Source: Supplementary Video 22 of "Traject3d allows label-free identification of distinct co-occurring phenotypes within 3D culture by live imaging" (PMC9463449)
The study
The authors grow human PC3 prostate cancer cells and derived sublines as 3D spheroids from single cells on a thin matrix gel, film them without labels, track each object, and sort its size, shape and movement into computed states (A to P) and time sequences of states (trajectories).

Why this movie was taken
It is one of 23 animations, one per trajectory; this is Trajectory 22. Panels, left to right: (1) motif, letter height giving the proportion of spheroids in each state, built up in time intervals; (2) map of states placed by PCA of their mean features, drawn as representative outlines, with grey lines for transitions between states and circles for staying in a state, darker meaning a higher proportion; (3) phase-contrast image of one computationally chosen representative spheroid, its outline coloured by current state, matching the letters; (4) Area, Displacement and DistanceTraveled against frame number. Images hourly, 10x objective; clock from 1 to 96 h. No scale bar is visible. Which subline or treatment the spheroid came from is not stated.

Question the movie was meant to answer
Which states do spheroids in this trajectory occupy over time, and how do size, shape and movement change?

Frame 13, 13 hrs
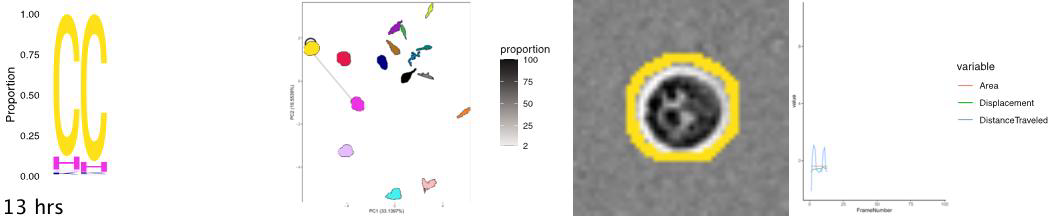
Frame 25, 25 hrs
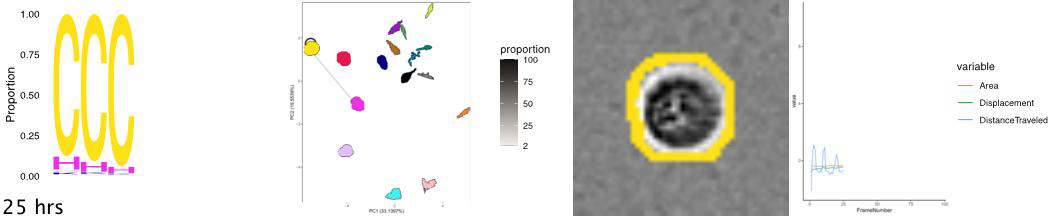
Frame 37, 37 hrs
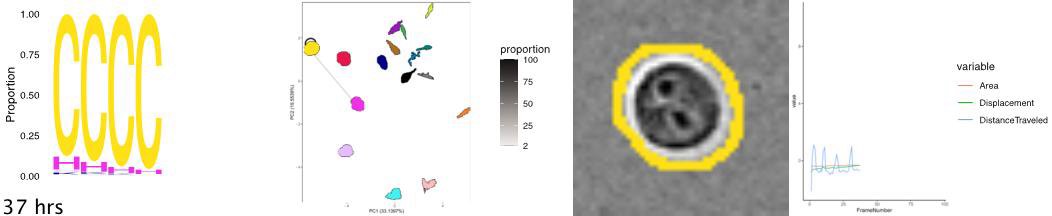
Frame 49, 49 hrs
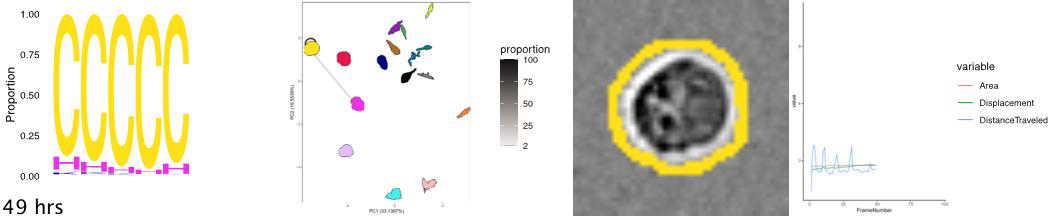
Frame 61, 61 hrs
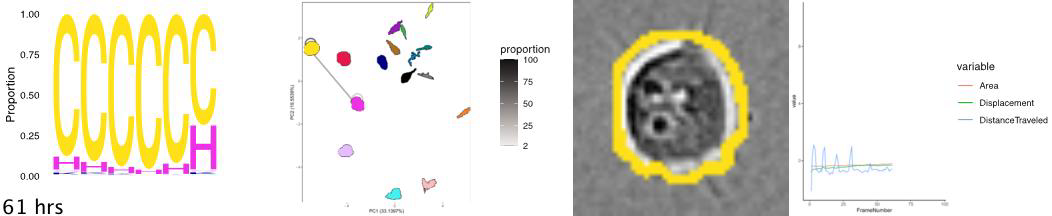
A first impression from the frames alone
Main spots go from about one to two to four across two suspected mitoses, with no daughters. Frames: at 6-20 h one dominant spot sits in a paler zone, with a smaller one beside it. The texture is even at 22 h. Two strong spots, each in its own pale zone, persist from about 36 to 63 h. The notes record a second loss at 64-65 h. Many small spots follow, and from about 79 to 93 h an arc of about four remains, three strong and one smaller. No phase-bright border ever splits the body. Knowledge: nucleoli break down in mitosis and then re-form and coalesce, and genome doubling adds nucleolar organisers. Inference: a stepwise rise after each loss fits repeated nuclear division without cytokinesis, or endomitosis, better than random vacuoles. The roughly 42 h spacing would then be a slow but intact cycle. The count is approximate, because small spots come and go with focus.

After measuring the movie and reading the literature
A "spheroid" that looks like one multinucleate cell
In 1 of 1 unlabelled 96-hour recordings of this object, one round cancer "spheroid" twice loses its nucleolus-like spots and regains more of them (one, then two, then three or more) without visibly splitting, as a single cell would if it twice entered mitosis and failed to divide, though no DNA or membrane label tests this.

No DNA, membrane or nucleolar label exists for this movie, so nuclear number and cell number are inferred. The evidence is one object and two events.

The object is a computer-chosen "spheroid" that stays nearly round for most of four days. From 3 to 21 h it holds one dominant dark spot in a pale zone, as a large nucleolus in a nucleus would look. At 22 h the texture goes even, at 23 h the body bulges to one side for one frame, and at 24 h it is round and spotless. Small spots return, and from about 36 to 63 h two main spots are seen, each in its own pale zone. At 64 h both vanish in the same hourly frame, the tail retracts, the body rounds and area drops 31%, part of it tail. Many small spots then merge into three strong and one to three weaker ones. "Four" is approximate.

Measurement supports this only in part. Median contrasts rise from one strong spot (63 against 36) to two (78 and 60 against 35) to three or more (116, 97, 84). But exactly two strong spots are counted in 18 of 28 frames, the largest contrast gap is as often after one spot as after two, a low cut-off gives no step, and the detector still finds dark texture at both losses. The losses rest on the eye and on lower texture.

Disappearance, return as many small spots and coalescence are how nucleoli behave through mitosis (established knowledge). The chief rival is ordinary division into packed cells, about 20%. Against it, no border is seen over 39 h, one tail serves the whole, and both spots vanish together. In Video 23 a real division shows a notch at 7 h and borders at 9 and 20 h, yet the border test flags only 8 of 25 control frames, so its silence here is weak evidence. Two pale zones favour failed cytokinesis at the first event; nuclear number after the second cannot be read.

None of four other usable movies shows the series, three of them sampled coarsely. Cause is untested: subline and treatment are unstated and drug-treated samples are pooled.

The paper prints this object in Supplementary Fig. 11B, and I found no remark on failed division; Supplementary Figs 9, 10 and 12 were not opened as images. Failed cytokinesis in spheroids is known (PMC5438690). What remains new is the case: one trajectory exemplar that is more likely than not a single giant cell.

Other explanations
1. Two, later several, tightly compacted cells after ordinary division (about 20%). For: PC3 objects do become multicellular, Video 23's border is undetected in 17 of 25 frames, fixed round PC3 spheroids hold many nuclei, and the spot pair is near the centre in some frames. Against: no border seen over 39 h, same-hour loss of both spots, whole-body rounding, one tail.
2. One nucleus gaining nucleoli by mitotic slippage or endoreplication (about 7% for event 1; open for event 2). For: slippage also loses and regains nucleoli. Against: spotless only about 2-3 h, two pale zones about 12-15 um apart.
3. Vacuoles or engulfed bodies (about 2%). Against: all vanish together twice, with rounding the second time.
4. Focus or contrast artefact (about 1% for the whole pattern). Focus and contrast vary hour to hour and change minor spots, but two spots persist about 28 h by eye.
Cause, a separate and untested question: the trajectories pool docetaxel- and cabozantinib-treated and ZEB1/ESRP-depleted samples, so a treatment effect cannot be excluded. Quick mitotic exit and a neat two-spot result argue only weakly against docetaxel arrest.

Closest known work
NEAREST OPENED: PMC5438690 (passages). Time-lapse in HeLa, Hek293 and other spheroids shows cytokinesis failure giving binucleate cells, raised by about 20% over 2D. Same: 3D culture, one round cell after anaphase, binucleation. Differs: labelled cells in established 7-day spheroids. LEFT AS NEW: one unlabelled PC3-derived object on gel, apparently failing twice over 96 h, followed by its nucleolus-like spots. No new mechanism.
ABSTRACT ONLY: PMC3741384, cells in suspension pass several cycles with uncompleted cytokinesis, forming bi- and multilobular cells; differs in lobed shape. PMC11090133, human hepatocytes become binucleate by late cytokinetic regression with normal mitotic timing. PMC5355243, binucleated intermediates entering bipolar or multipolar mitosis after asbestos. PMC11269155, review naming cytokinesis failure as a route to polyploid giant cancer cells. PMC11169520, nucleoli detected label-free by holographic phase imaging.

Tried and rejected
Absolute spot counts by difference of Gaussians and at contrast >25: too many rim and texture spots, no clean step; replaced by rank contrast of spots dark on nearly all sides, chosen after seeing the data. Largest-gap test: supports one spot in epoch 1 (13 of 18) but is split 12 to 13 between one and two in epoch 2 and weak for three in epoch 3 (10 of 25). Detector at the losses: does not fall to zero. Same detector elsewhere: Video 23 rises to 18 spots in a truly multicellular body, so a rising count alone does not diagnose multinucleation. Bright-chord border test: flags only 8 of 25 post-division control frames; supportive, not decisive. Area fall at event 1: looked for, not found. Video 20 has one large dark body in a pale ring late, no step series seen at the sampled frames. The border measurement failed to sample beyond 63 h.

